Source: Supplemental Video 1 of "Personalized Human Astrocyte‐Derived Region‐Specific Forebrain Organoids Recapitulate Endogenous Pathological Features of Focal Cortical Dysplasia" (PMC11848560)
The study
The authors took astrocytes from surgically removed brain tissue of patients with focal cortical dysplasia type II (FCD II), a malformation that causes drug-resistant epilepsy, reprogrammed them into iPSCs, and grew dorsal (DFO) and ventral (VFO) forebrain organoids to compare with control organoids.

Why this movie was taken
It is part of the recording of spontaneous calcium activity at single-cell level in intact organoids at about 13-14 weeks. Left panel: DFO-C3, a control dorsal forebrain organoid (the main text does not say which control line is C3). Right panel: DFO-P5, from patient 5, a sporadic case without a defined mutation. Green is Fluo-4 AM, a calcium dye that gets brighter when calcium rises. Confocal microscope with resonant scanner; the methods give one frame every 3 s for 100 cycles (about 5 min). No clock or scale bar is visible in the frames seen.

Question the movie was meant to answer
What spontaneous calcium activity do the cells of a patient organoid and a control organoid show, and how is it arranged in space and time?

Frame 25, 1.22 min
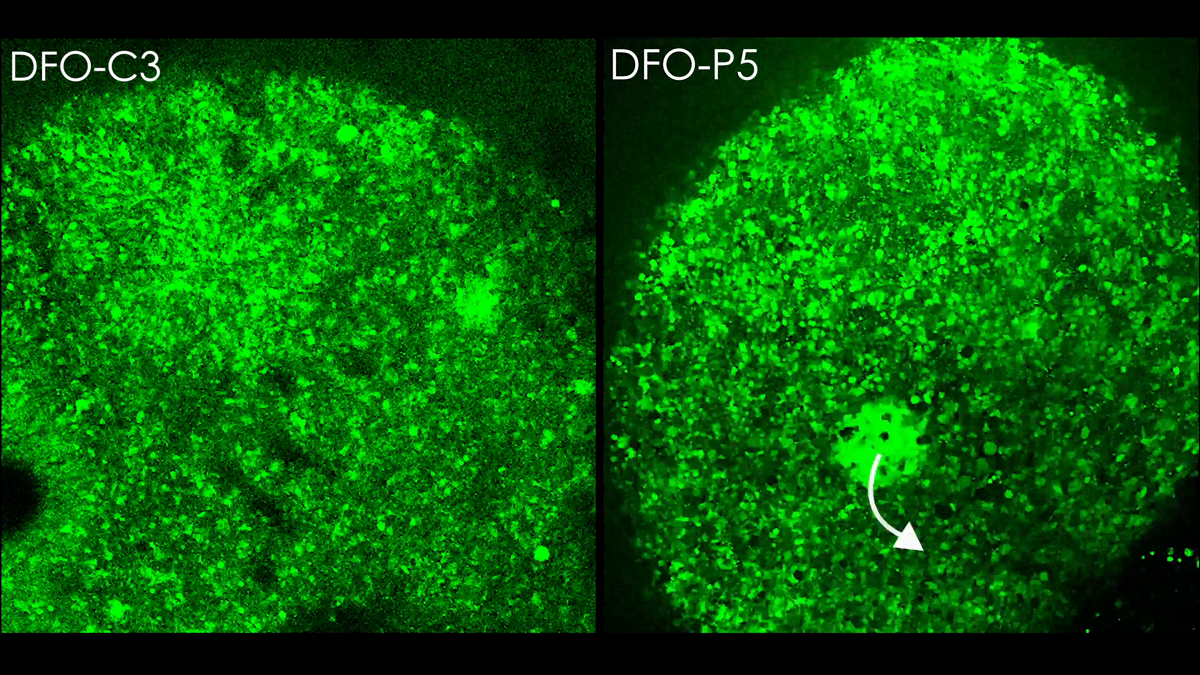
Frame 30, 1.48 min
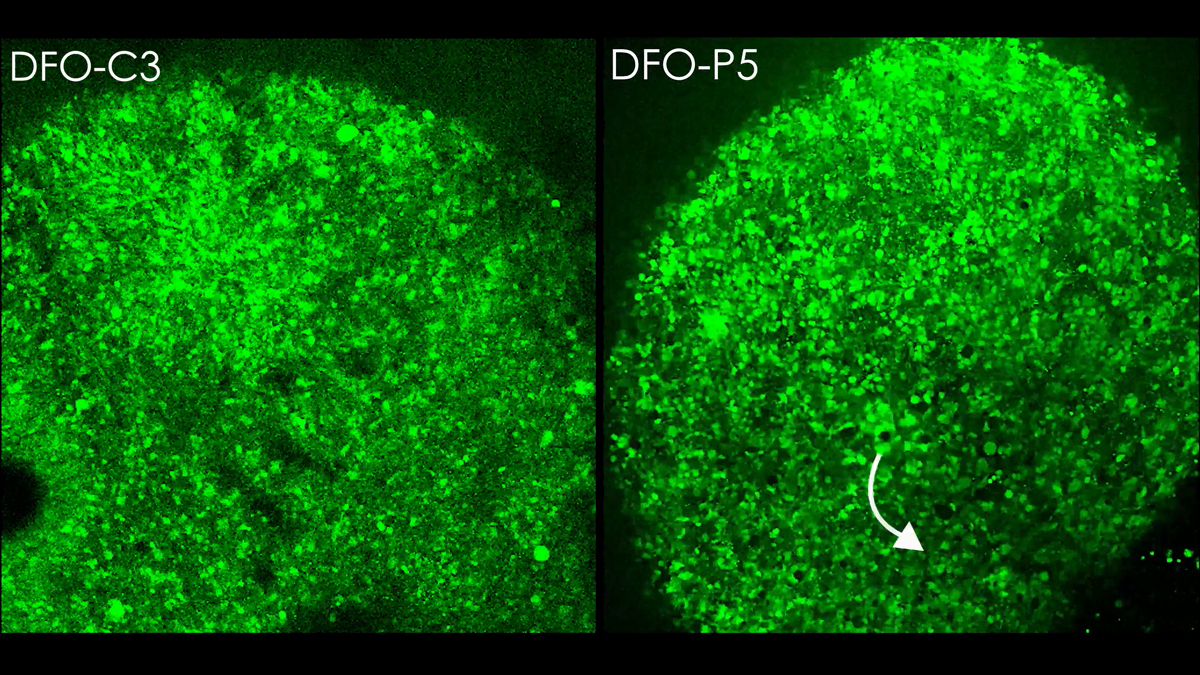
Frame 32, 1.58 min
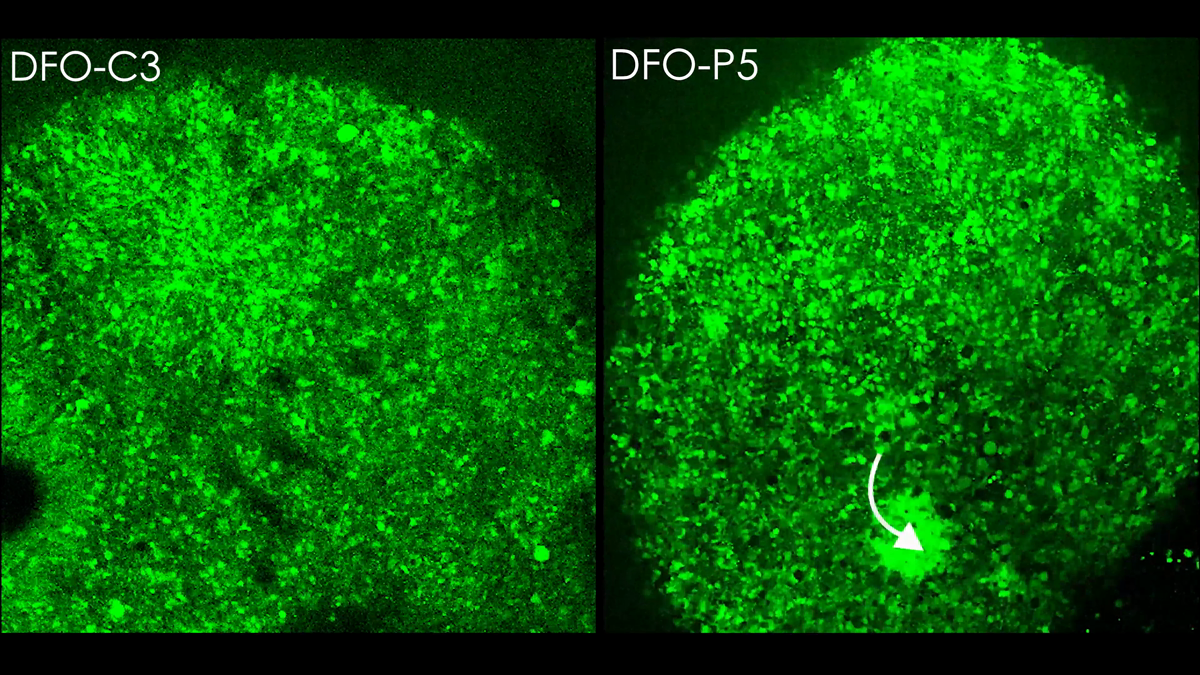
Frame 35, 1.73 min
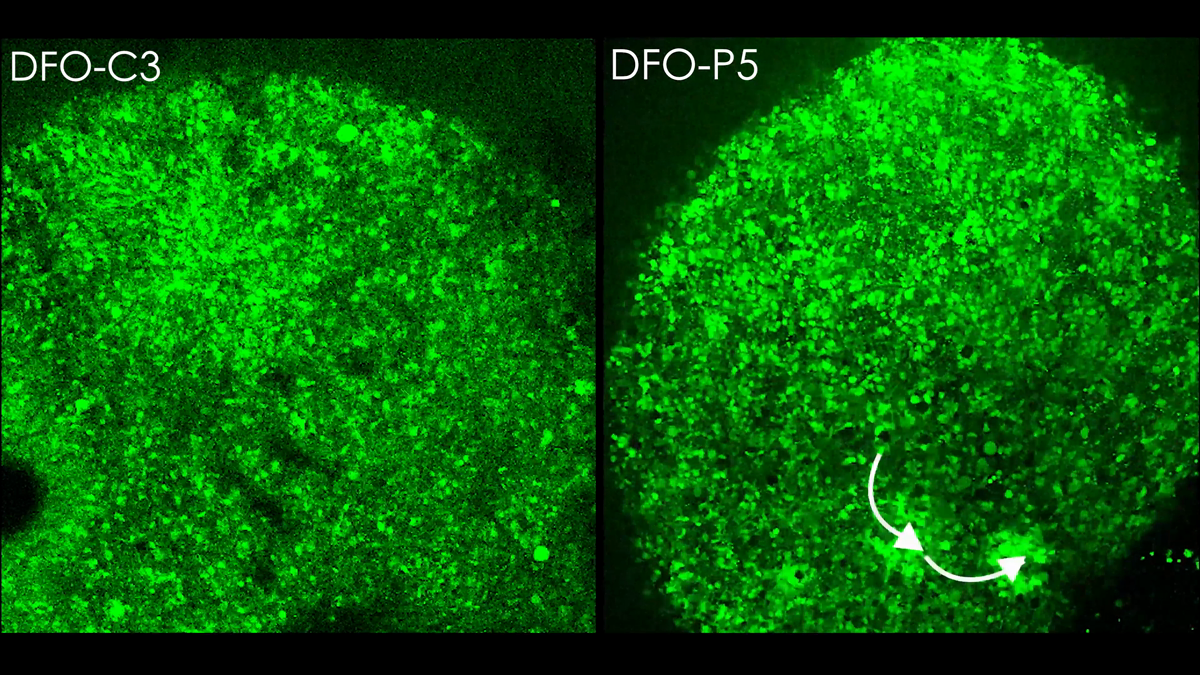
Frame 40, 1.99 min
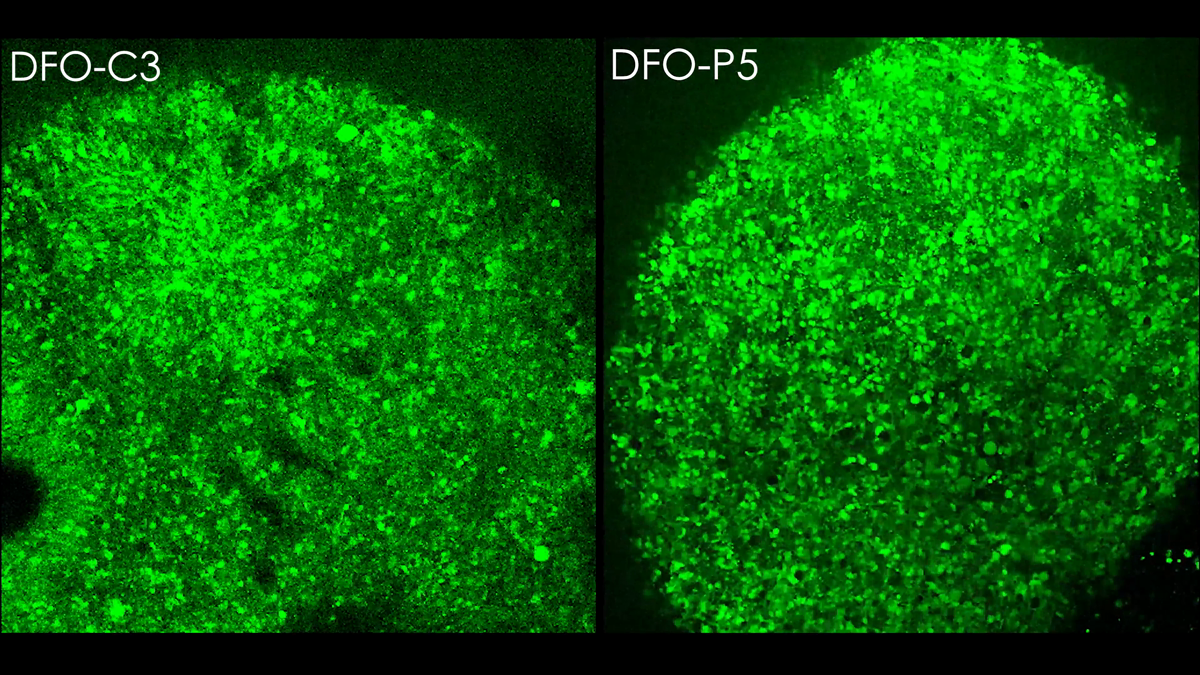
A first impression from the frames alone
Nearly the same multicellular territory fires twice, starting beside the same dark profile. Seen in the frames: at 1.22 and 3.32 min the first raised cells lie beside the same round dark body. The signal then fills almost the same territory, with over 80% area overlap measured in the notes, and stops at a similar limit. Fixed landmarks stay in place, so this is the same tissue. Inference: the tissue may contain a stable initiating site within a coupled domain of fixed extent, unlike random waves whose limits would vary. A leaking dying cell, an excitable neighbour or a source above or below the plane could be the initiator.

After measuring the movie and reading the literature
Two calcium waves share a site, not edges
In one patient organoid the same patch of tissue lit up twice about two minutes apart with similar size and timing, but the second patch was shifted partly in step with its starting point, so this single pair does not show a fixed cell territory or a fixed trigger beside the dark spot.

First, the limits. There is one pair of overlapping large waves among 20 events in one patient organoid, in one plane at 3 s per frame. No test of cell type, gap junctions or ATP can be run, and the true starting points are unresolved.

What is seen is sound. The flares at frames 24 and 66 occupy much the same tissue, which moves by at most 0.2 px between them. Shared tissue rises 124 and 118 grey levels over noise near 2. Both reach a radius of about 50 px within three frames and fade alike. Both first appear close to one dark profile.

The reader inferred a fixed coupled territory. That predicts an unmoving edge. The second wave starts up and to the right of the first, and its edge is displaced the same way by up to 14 px, though it coincides in 3 of 11 sectors. Using starts measured only from the brightest 1,000 pixels of each first frame, the predicted shift raises overlap from 0.73 to 0.77-0.81; half that shift gives 0.83; opposite and perpendicular shifts give 0.45-0.54. The edge therefore follows the start, but only partly. Two plain discs offset by the full start distance would overlap 0.66, less than observed, so some shared local influence, or an unresolved or out-of-plane start, remains possible. Shifting by the brightest-point offset fails.

Other events weaken a fixed unit. A small flare at frame 45 starts about 40 px from the dark profile, inside the territory, and does not fill it; a wave at frame 75 overlaps part of both. The dark body is not shown to be a trigger: the brightest first points lie 39 px apart on opposite sides of it, and the 20 starts are not notably near such bodies. Wave reach is not constant either: radii run from 16 to 62 px.

Best reading, at about 0.6: self-limited radial waves of similar strength from nearby points. By eye from Figure 4H, radius is about 100 um and early speed about 17 um/s, in the range of cultured astrocyte waves. Cell type is inferred. A hot spot stays possible: random placement gives so close an overlap in 3-5% of trials, but the pair was picked after the fact. The one other calcium movie opened showed no re-firing beyond chance.

The source describes radial spread, not re-firing, but Figure 4I seems to plot it: one of 22 rows has bursts near 26% and 68% of the recording. This is an undiscussed, ordinary recurrence.

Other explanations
1) Stable start plus coupled domain of fixed extent (the reader's idea), about 0.12. For: similar size, time course and place; edges coincide in 3 of 11 sectors. Against: fixed alignment fits worse than the start-predicted shift (0.73 against 0.77-0.81); the crescents reached by one wave rise 64-73 in it and only 7-12 in the other (crescents chosen by threshold, so partly circular); inner event does not fill it, neighbour overlaps it.
2) Strict single hot spot or initiating cell without a fixed border, about 0.18. For: both first frames lie within 12 px of one dark profile, and only about 2% of lower tissue lies within 14 px of one so dark; P 0.03-0.05 for overlap. Against: brightest first points 39 px apart, third seed about 40 px away; n=2, chosen after the fact. An out-of-plane source could shift the apparent start and edge and cannot be excluded.
3) Dying or leaking dark cell as trigger, about 0.05, inside rival 2. Over 20 events, starts lie a median 70 px from such profiles, against 61 px (all tissue) or 79 px (lower tissue) at random; no death marker.
4) Chance neighbours: some pair within 17 px in 44% of random placements, but IoU of at least 0.69 in 3-5%, about 0.08; compatible with the best explanation.
5) Artefact (drift, overlays, splice): under 0.02.

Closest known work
Nearest opened: PMC5640625 (rat astrocyte cultures; 22.6 um/s proximal, 9.3 um/s distal, radius about 200 um, gap junction then ATP). Same: radial, self-limited wave of like speed. Differs: 2D, mechanically triggered, no spontaneous recurrence. Left as new: only one recurrence at nearly one site in a human FCD organoid, already plotted in the source.
PMC11848560 (source, opened): same recording, radial clusters; no site or territory conclusion.
PMC8706707 (opened): zebrafish cerebellar radial glia, spontaneous calcium in small clusters; cites radially expanding transglial waves. Differs: species and tissue; no boundary test in passages read.
PMC6312409 (not opened, abstract opening only): regular periodic waves in adult cochlear supporting cells, gap-junction dependent.
PMC9988258 (not opened, abstract opening only): embryonic retinal waves from several locations, reduced in frequency by gap-junction block.

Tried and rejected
Drift and arrow overlays: rejected as causes. Exactly fixed boundary: fits worse than a start-predicted shift, though edges follow the start only in part. Constant reach for all waves: rejected, radii 16-62 px. Dark profiles as general triggers: not supported over 20 events. Repeat in VFO-P4: none beyond chance, though the detector found 32 events there. Growth curves for the left neighbour and the frame-75 event were not obtained; that script stopped with an error.

